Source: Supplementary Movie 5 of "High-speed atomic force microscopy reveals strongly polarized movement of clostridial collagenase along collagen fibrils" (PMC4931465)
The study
The authors use high-speed atomic force microscopy (HS-AFM) to film a bacterial collagenase, Clostridium histolyticum ColG, together with the collagen it acts on. Purified rat tail type I collagen is assembled on mica into flat sheets (microribbons) made of parallel minimal fibrils, and recombinant ColG is added in buffer at room temperature. There are no cells.

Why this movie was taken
It is a close-up view for following individual minimal fibrils and individual ColG molecules at the same time. The image is surface height (Z-scale 5 nm), with no fluorescent marker; ColG appears as small particles. Both panels show the same recording: left without marks, right with marks added by the authors, namely a white line with N and C for collagen polarity, and open circles and lines for positions and traces of individual ColG molecules from binding to dissociation. Each panel is 200 × 200 nm (100 × 100 pixels), scanned at 0.3 s per frame; bar 50 nm. The printed clock is time after adding ColG, from 780.0 to 1138.8 s. The file contains repeated frames.

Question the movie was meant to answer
How do individual minimal collagen fibrils behave over time in the presence of ColG, and how does this relate to where ColG molecules engage?

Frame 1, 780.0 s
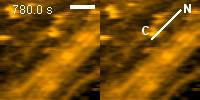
Type I collagen is a triple helix about 300 nm long and 1.5 nm thick, so this 200 nm field is shorter than one molecule. Here the molecules have packed side by side, in a shared N-to-C direction, into minimal fibrils that form a flat sheet on mica. The tight helix hides its peptide bonds from most proteases. ColG, a zinc metalloprotease, is known from other work to combine a saddle-shaped catalytic module with collagen-binding domains, and it cuts at many sites before glycines once the helix is locally opened. The experiment asks whether a fibril shifts, loosens or disappears where single ColG molecules engage, and whether their movement follows collagen polarity.

At 780 s the sheet has already spent 13 minutes with enzyme, so this is not an untouched starting state. A broad bundle of parallel fibrils still runs along the marked N–C axis, with taller patches roughly 50–70 nm apart, possibly the D-period (about 67 nm), though bound enzyme could add height. A thinner strand runs separately alongside, across a low gap. The sheet beside the bundle's other flank is lower and patchy, probably from earlier digestion, though incomplete assembly would look similar. Compact tall particles there may be ColG, but no molecule is circled yet.

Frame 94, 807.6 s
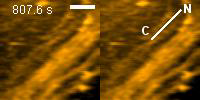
ColG is engaging the low, patchy sheet beside the bundle, and the minimal fibrils there are mobile. A loose fibril that lies straight along the N–C axis at about 785 s is kinked by 790 s; by 794 s a strand in this zone meets the bundle at an angle. Cleavage or lost lateral contacts could free such a strand, but tip forces may also push it.

The authors first mark several brief contacts, each of 2 s or less, between 781.2 and 784.2 s; one molecule runs about 30 nm toward collagen's N-terminal side in 0.6 s. A longer-bound ColG, marked from 793.8 to 804.6 s, travels roughly 35 nm toward the C-terminal side within about 3 s, lingers in a small area, then shifts to the bundle edge and is gone by 805.2 s, presumably dissociated. With runs both ways, collagen polarity alone does not set direction here; diffusion or carriage on a shifting fibril could look similar.

At about 807 s a fibril splits from the bundle's far flank: a groove opens and the bundle's edge moves in by about 8–10 nm within 3 s. The tall patches keep their places, about 60 nm apart along the fibrils, which favours the D-period over bound enzyme.

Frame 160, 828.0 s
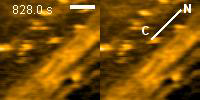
Minimal fibrils at both edges of the bundle are coming loose while its core holds together. On the flank next to the N–C mark, a single fibril bows out into an arc by 811 s, still meeting the bundle toward its N-terminal end. From 815 s it is only faint, and by 821 s it can no longer be followed, so it was cut and lost, lay back down, or moved too fast to image. On the opposite flank, strands bend, kink and rejoin around gaps that drop to the lowest level, probably bare mica. Such slack suggests that cleavage or lost lateral contacts have released part of each strand, though tip force could add to the bending.

Compact particles, probably ColG, come and go on the low sheet, with a cluster at 828 s. Many appear as short streaks, suggesting brief or mobile binding. Few sit on the bundle's top, so ColG may engage exposed or loosened fibrils more readily than packed ones. A faint lengthwise groove in the bundle at 828 s may be internal splitting, but needs to persist.

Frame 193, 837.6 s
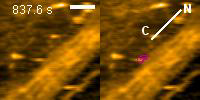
Another ColG molecule, marked by the authors from 834.6 s, engages the collagen beside the bundle on the N–C-mark side. By 837.6 s it is still within about 10 nm and its trace is a tight tangle, so unlike the longer-bound molecule marked at 793.8 s it makes no net run. It may be held by its collagen-binding domains while it probes or cuts; height alone cannot show a cut.

Another compact particle recurs beside this flank throughout, within roughly 20 nm, probably one longer-bound ColG, though exchange is possible. Tall particles also appear among the loose strands of the opposite flank, where minimal fibrils keep separating and rejoining. By 837.6 s one clear strand lies across a low gap from a bundle that looks slightly broader. An edge fibril may have settled back against the bundle, so loosening need not mean loss.

The lengthwise groove at 828 s did not persist as a clear split. ColG still favours flanks and loose strands over the intact core.

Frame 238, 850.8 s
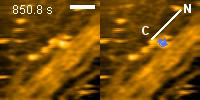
Another marked ColG stays bound at the edge of the bundle. The molecule marked from 834.6 s is unmarked by 838.8 s, so it presumably dissociated. By 840.0 s a new molecule is marked on the same flank, some 45–50 nm toward the N-terminal side; it stays within about 15–20 nm through 850.8 s. That is more than 10 s with no net run, probably tethered by its collagen-binding domains while the catalytic module probes or cuts.

The collagen beside it is loosening. At 844.2 s a faint strand leaves the bundle near this ColG and bows out toward the C-terminal side, and by 849 s a lower band lies along that flank. By 850.8 s tall particles line up from the marked ColG toward the C-terminal side over about 65 nm, perhaps several enzymes on one loosened fibril, though a raised, buckled fibril would look similar. One end is an unmarked particle that appears there at 845.4 s, perhaps one that shifted mainly across the axis toward the bundle; it then holds its place within a few nanometres.

The far-flank strands keep separating and rejoining; the core persists, with lengthwise grooves that come and go.

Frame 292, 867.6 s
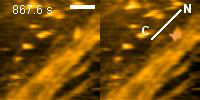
ColG keeps exchanging on the bundle's N–C-mark flank. The molecule marked from 840.0 s is unmarked by 853.8 s after about 13 s, presumably dissociated, and most of the raised line beside it has vanished. The particle at its C-terminal end is a separate, firmly bound ColG on the low sheet, probably: it holds one site within a few nanometres from 845.4 to 867.0 s, about 22 s. By 867.6 s that site is empty; a particle about 25 nm away may be the same enzyme or another.

Another ColG is marked from 860.4 s, some 30 nm toward the N-terminal side of the previous one. It stays within about 20 nm through 867.6 s, again without a net run. A branched, then elongated raised feature joins it at the bundle edge, perhaps neighbouring enzymes or a lifted fibril end.

From 859 s a faint strand runs beside this flank, and a groove separates it from the bundle by 864.6 s, consistent with peeling. The core persists; on the far flank, strands still part around low gaps.

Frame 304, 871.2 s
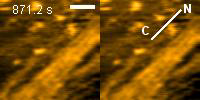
The collagen on the far flank loses a whole minimal fibril. The separate thin strand that has lain about 55–60 nm from the bundle's midline since 780 s, across the low ground, is last seen as a short piece at 870.0 s and is missing from 870.6 s. Such an abrupt disappearance is what cleavage and release would produce, but a height image cannot show the cut, and the strand could have been swept off by the tip. The inner far-flank strand, nearer the bundle, remains.

On the N–C-mark flank a minimal fibril is peeling. By 871.2 s a strand runs parallel to the bundle over its C-terminal half, with a groove roughly 80–90 nm long between them, stronger support for the peeling suspected at 864.6 s. Adjacent fibrils have probably lost their lateral contacts there, but the strand could settle back.

The ColG marked from 860.4 s is unmarked by 868.2 s, presumably dissociated; another is marked only briefly at 869.4 s, on the bundle's N-terminal part. At 868.8 s a row of raised streaks crosses the low sheet from the bundle edge for more than 100 nm, but 0.6 s later only separate particles remain, so it was probably mobile enzyme, dragged or exchanging, rather than a lasting lifted fibril. The core persists.

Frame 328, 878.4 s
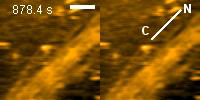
A minimal fibril beside the bundle's N–C-mark flank is now loose enough to change shape within seconds, and a tall particle, probably ColG, sits at its visible end. The groove seen at 871.2 s is indistinct by 872.4 s. At 874.8 s a thin, straight strand about 70 nm long lies farther from the bundle, with the particle near its N-terminal end; by 877.2 s a shorter, curved strand trails from a particle there, and by 878.4 s little of it remains. This may be the peeled fibril after further release, with ColG engaging a free end, but a lifted collagen end or tip dragging could look similar.

The particle recurs within about 35 nm, shifting both ways along the fibril axis, so it shows no net directed run. The authors do not mark it; they mark only momentary contacts nearer the bundle's N-terminal part, at 871.8 and 873.0 s.

On the far flank the outer strand lost at 870.6 s has not returned, while the inner side strand parts and rejoins. Tall particles appear over the ground the lost strand occupied, either ColG or collagen fragments. The core persists.

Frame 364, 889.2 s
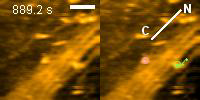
Two marked ColG molecules now shift toward collagen's C-terminal side on opposite flanks of the bundle. On the far flank, one marked by 883.2 s sits on the loose side strand, travels about 17 nm within 2.4 s, then stays within a few nanometres through 889.2 s, at the point where that strand joins the bundle. On the N–C-mark flank, another, marked from 884.4 s, ends about 15 nm further C-terminal and is unmarked by 888.6 s, presumably dissociated, although a raised streak remains nearby at 889.2 s. A further particle is newly marked farther along that edge. With the run at 793.8 s this could hint at a C-terminal bias, but the brief run at 781 s went the other way and these steps are short, so diffusion or carriage on a moving fibril remains possible.

The gap on the N-terminal side of the far-flank ColG stays open, while the strand on its C-terminal side seems to have settled against the bundle. ColG may therefore mark a splitting fork, though the strand was already parting before it was marked. By 889.2 s the core's N-terminal part shows parallel ridges, possibly fibrils beginning to separate.

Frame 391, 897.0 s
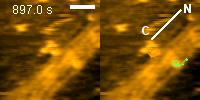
The far-flank ColG stays at its strand's junction with the bundle while the fork beside it closes, which weakens the idea that a bound ColG necessarily keeps a fork splitting. Its mark moves only a few nanometres, yet the gap on its N-terminal side, clear until 891.6 s, shrinks and is closed by 897.0 s. The bundle is now broad there, so the strand probably settled back rather than being lost.

On the N–C-mark flank, the ColG newly marked there at 889.2 s travels about 20 nm toward the N-terminal side by 890.4 s and is unmarked by 891.0 s, evidence against a strict C-terminal bias. Another, marked by 895.8 s, lingers at this edge.

Out on the low sheet, a tall clump holds nearly still from 891.6 to 895.8 s, with a faint strand trailing toward the C-terminal side: perhaps several ColG on a loosened fibril, or a lifted collagen end. By 897.0 s that site is empty and a lobed clump surrounds the marked ColG, possibly the same material relocated. Grooves recur along the bundle's N-terminal part here from 892.8 s, suggesting renewed peeling.

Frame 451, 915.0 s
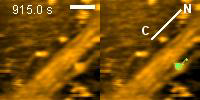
The far-flank ColG stays bound while its minimal fibril parts from the bundle again. Marked since 883.2 s, this enzyme has now held for over 30 s, the longest of the marked molecules, and its trace has only tightened since its early C-terminal shift. The strand reopens intermittently: a gap shows beside the enzyme at 903.0 s, is hard to see at 906.0 s, and by 915.0 s a clear groove runs toward the N-terminal side. So the strand had settled back at 897.0 s rather than being lost. Its lateral contacts are probably weakened around the bound ColG, but the enzyme could equally prefer an already loose strand.

On the N–C-mark flank, engagement is briefer and sometimes mobile. Just after 897.0 s the ColG marked within the lobed clump runs toward the N-terminal side, about 50 nm from its first marked position, by 898.2 s, and is unmarked by 898.8 s; the raised clump relocates with it and is gone by 900.0 s. Three more are marked one after another near the same edge, from 901.2 to 903.6 s, 906.6 to 912.6 s and 908.4 to 910.8 s, and stay nearly in place. All are unmarked by 915.0 s. Low ground borders parts of this flank, but the core persists.

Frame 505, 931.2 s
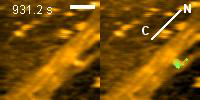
The far-flank ColG remains at the point where its minimal fibril joins the bundle, having been marked for 48 s with only a few nanometres of drift. The groove on its N-terminal side is now open at nearly every check, and by 931.2 s a thin side strand reaches the bundle through the enzyme. Lateral contacts beyond this point have probably been lost more lastingly than at 897.0 s. The fork has not advanced past the enzyme, so ColG may pin the junction rather than drive splitting.

On the N–C-mark flank, exchange continues. One ColG, marked only from 925.2 to 926.4 s, moves about 23 nm toward the N-terminal side along the bundle edge before its mark ends. Two more are marked farther toward the N-terminal side, at 928.2–928.8 s and 929.4–930.6 s; all are unmarked by 931.2 s although a particle remains close to the last sites, so loss of a mark does not prove dissociation.

Beside the bundle, a large clump at 921.6 s separates into compact particles by 922.8 s; by 931.2 s particles on the low sheet form a short row, perhaps several ColG on one fibril. The core persists, with recurring lengthwise grooves.

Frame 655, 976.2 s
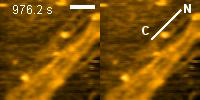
The far-flank ColG has finally let go, and its minimal fibril stays parted from the bundle without it. The mark holds its place through 966.6 s, so the enzyme stayed bound for about 83 s; by 967.2 s mark and tall particle are both gone, presumably through dissociation. The strand still lies about 33–35 nm from the bundle's midline across an equally low gap after the enzyme leaves, as it did before. It was therefore neither digested away nor drawn back on release, so the enzyme was not needed to keep this fork open during these seconds.

On the N–C-mark flank, raised streaks leave the bundle at 938.4 s, and at 946.2 s its edge splays out toward the C-terminal side. By 954.0 s the edge is smooth, so those strands either rejoined or were lost. A marked ColG near the N-terminal end, from 935.4 to 939.6 s, is brief.

From 958.8 s, parallel ridges show within the core, firmer evidence of internal loosening, though its width there barely changes. On the low sheet beside it, a thin strand becomes visible, and an unmarked particle, probably ColG, stays within a few nanometres on or next to that strand from about 963 s.

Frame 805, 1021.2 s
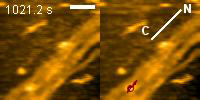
The far-flank minimal fibril remains parted from the bundle but intact without the enzyme that sat at its junction. Through to 1020 s it stays about 32–36 nm from the bundle's midline across a low gap, apart from moments when tall particles cover it, as at 991.2 s, or pile up near its base, as at 998.4 s. From about 980 to 1003 s such clumps come and go over the low ground beside it, probably ColG or ColG holding fragments, yet the strand survives. Its lateral contacts stay weak, and enzyme nearby is not sufficient to remove it in this time.

A newly marked ColG, present from 1003.2 s, holds through 1021.2 s on the bundle near its N–C-mark edge. It moves slightly N-terminal, then back C-terminal, within about 20 nm along the fibril axis, which looks more like local diffusion than a directed run. The unmarked particle on the low sheet has held one site for about 35 s, until roughly 998 s, so long residence does not require a fork.

Parallel ridges are clearer in the bundle's N-terminal half by 1006.2 s, so fibrils have probably spread apart or rejoined. On the low sheets, elongated features at 1021.2 s may be collagen fragments or paired ColG.

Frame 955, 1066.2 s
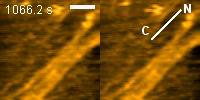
The bundle loses its far-flank strand and then comes apart from within. The strand lies back against the bundle at about 1022–1023 s, shows faintly at 1025.4 and 1027.2 s, and is not seen again. Over the same few seconds the bundle's far edge in its middle part moves in by about 6–7 nm and stays there, roughly the width of one or two minimal fibrils, so removal is likelier than merging alone. The ColG marked since 1003.2 s, on the opposite side, is unmarked by 1027.2 s; the timing is close, but nothing shows that it caused the loss.

From 1028.4 s the N-terminal half divides lengthwise, and at 1036.2 s a groove separates two arms of fibrils. The groove is shallower as ridges reappear at 1044–1051 s, but by 1066.2 s the arms diverge in a clear fork. Lateral contacts between fibrils are probably failing, through cleavage or tip-aided separation. The N–C-mark flank also peels: at 1058.4 s a thin strand arcs away, and a thicker one parts toward the C-terminal end. The arc has gone by 1066.2 s.

A ColG marked on the N–C-mark flank at 1036.2 s runs about 25 nm toward the N-terminal side within 2 s, lingers, and is unmarked by 1042.8 s. Others are marked briefly from 1046.4 to 1050.6 s, one on the far flank. Two tall particles, probably ColG, sit on one arm of the fork at 1066.2 s, but the arms had already separated.

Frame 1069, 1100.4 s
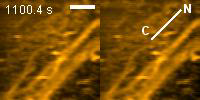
The bundle's internal split now opens and closes, so its fibrils are losing lateral contact but not yet separating for good. The groove between the two arms runs far toward the C-terminal end at 1071.6 s, fills with shallow ridges at 1077.6 s, forks again by 1083.6 s and is indistinct at 1094.4 s. By 1100.4 s one arm is a narrow, smooth strand beside a groove roughly 80 nm long. The earlier fork was therefore not permanent, and cleavage elsewhere along the fibrils or tip force could loosen them this way. The height bands about 60 nm apart, which the fibrils have shared since the start, fade from about 1095 s, as expected if neighbours no longer lie in register.

Splaying now reaches the C-terminal half: several ridges show there from 1083.6 s, and by 1100.4 s a thin strand bows off the N–C-mark flank over about 100 nm, rejoining near the C-terminal end.

Particles, probably ColG, keep changing position on the low sheet. Marked contacts are few and brief: one at 1069.8–1070.4 s steps about 20 nm toward the C-terminal side at the N–C-mark edge, and one is marked at 1076.4 s. At 1100.4 s a particle touches the arm near the groove's end, but splitting preceded it.

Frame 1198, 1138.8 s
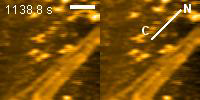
The bundle ends the movie thinned and loosened but uncut across its visible length. Its fibrils keep parting and closing. The strand bowed out at 1100.4 s is no longer separate by 1107.0 s. At 1119.6 s a thin minimal fibril can be followed along almost the whole bundle, touching it mainly mid-length. By 1138.8 s the N-terminal fork, still open at 1132.8 s, has closed, while a strand remains parted in the C-terminal half. Such reversibility fits failing lateral contacts rather than completed removal, with tip force possibly helping.

Marked ColG molecules now make fast runs toward collagen's N-terminal side: one crosses the bundle's middle, covering about 70 nm within roughly 1 s by 1112.4 s, and another moves about 37 nm between 1129.8 and 1131.0 s along the N–C-mark edge. A last one, from 1135.8 s, stays at that edge within a short trace. The fibrils they pass are not visibly cut, and two fast runs could include diffusion between neighbouring sites.

Tall clumps form and move around this flank, perhaps several ColG or ColG holding collagen fragments. A large one sits at the N-terminal fork at 1132.8 s, but that fork opened long before. A dark patch beside the N-terminal part at 1138.8 s lasts a single frame, so it does not show erosion of the sheet. Across the movie, ColG engages mostly edges and loosened collagen, without showing that each binding causes splitting.

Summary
ColG works on collagen whose packing limits its access: each minimal fibril is held straight by lateral contacts with its neighbours. At 780 s a broad bundle of parallel fibrils lies beside a lower, patchy sheet, with a thin strand running separately on its far side. Height bands about 60 nm apart, probably the D-period, show the fibrils lying in register. At about 807 s a fibril parts from the far flank, and at about 870 s the outer thin strand disappears for good. From 883 to 967 s one ColG holds the junction between the parted fibril and the bundle; the gap beside it opens, closes at 897 s and reopens. After this enzyme leaves, the fibril keeps its place for more than 50 s, then lies back and is gone by 1028 s, leaving the bundle narrower. The bundle then divides internally, with forks that open (1066 s) and close, and its banding fades from about 1095 s. Digestion probably contributed, but height cannot show individual cuts.

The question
The movie answers this partly. Minimal fibrils behave as mobile units: they part from a neighbour, bend, then either merge back or disappear abruptly. Merging is clear on the far flank, where the gap beside the bound ColG (889.2 s) closes at 897.0 s and reopens by 915.0 s. Loss is clear at about 870 s and 1028 s, and the bundle ends some 5–10 nm narrower. ColG engages mainly edges and loosened strands (850.8, 889.2 s), so binding and fibril mobility coincide in place. Cause is not shown: neither loss has a marked ColG on the lost strand at that moment, fibrils often part before ColG arrives, and one strand outlasts its enzyme. A companion inhibitor recording shows a broad sheet for only about a minute, so it cannot serve as a matched control for this isolated bundle.

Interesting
First, residence times differ greatly: about 83 s at one junction and 23 s on the bundle, but often under 5 s at the edge. Unmarked particles also hold single sites on the low sheet for about 22 s and 35 s, so a fork is not required. Long stays may be stalled or tethered enzymes. The difference is clear, its cause uncertain. Dwell times of full-length ColG, the catalytic module alone and a zinc-site mutant could be compared.

Second, loosened fibrils re-merge before some are lost. Re-merging may temporarily shield collagen from digestion, or set up a different packing that digests differently. Re-merging is well supported; its effect is a guess. Height and width profiles over time, with inactive enzyme and varied tip force, would test it.

Third, marked ColG moves both ways, but of about ten net runs of roughly 20 nm or more, seven go toward collagen's N-terminal side, including the longest (897–898 and 1111–1112 s). A companion clip from this study also shows ColG moving N-terminally with a furrow opening behind it. In this movie the sample is small and no run leaves a visible cut, so my confidence in a bias is moderate. Tracking many molecules on collagen of known polarity, with and without zinc chelation, would test it.

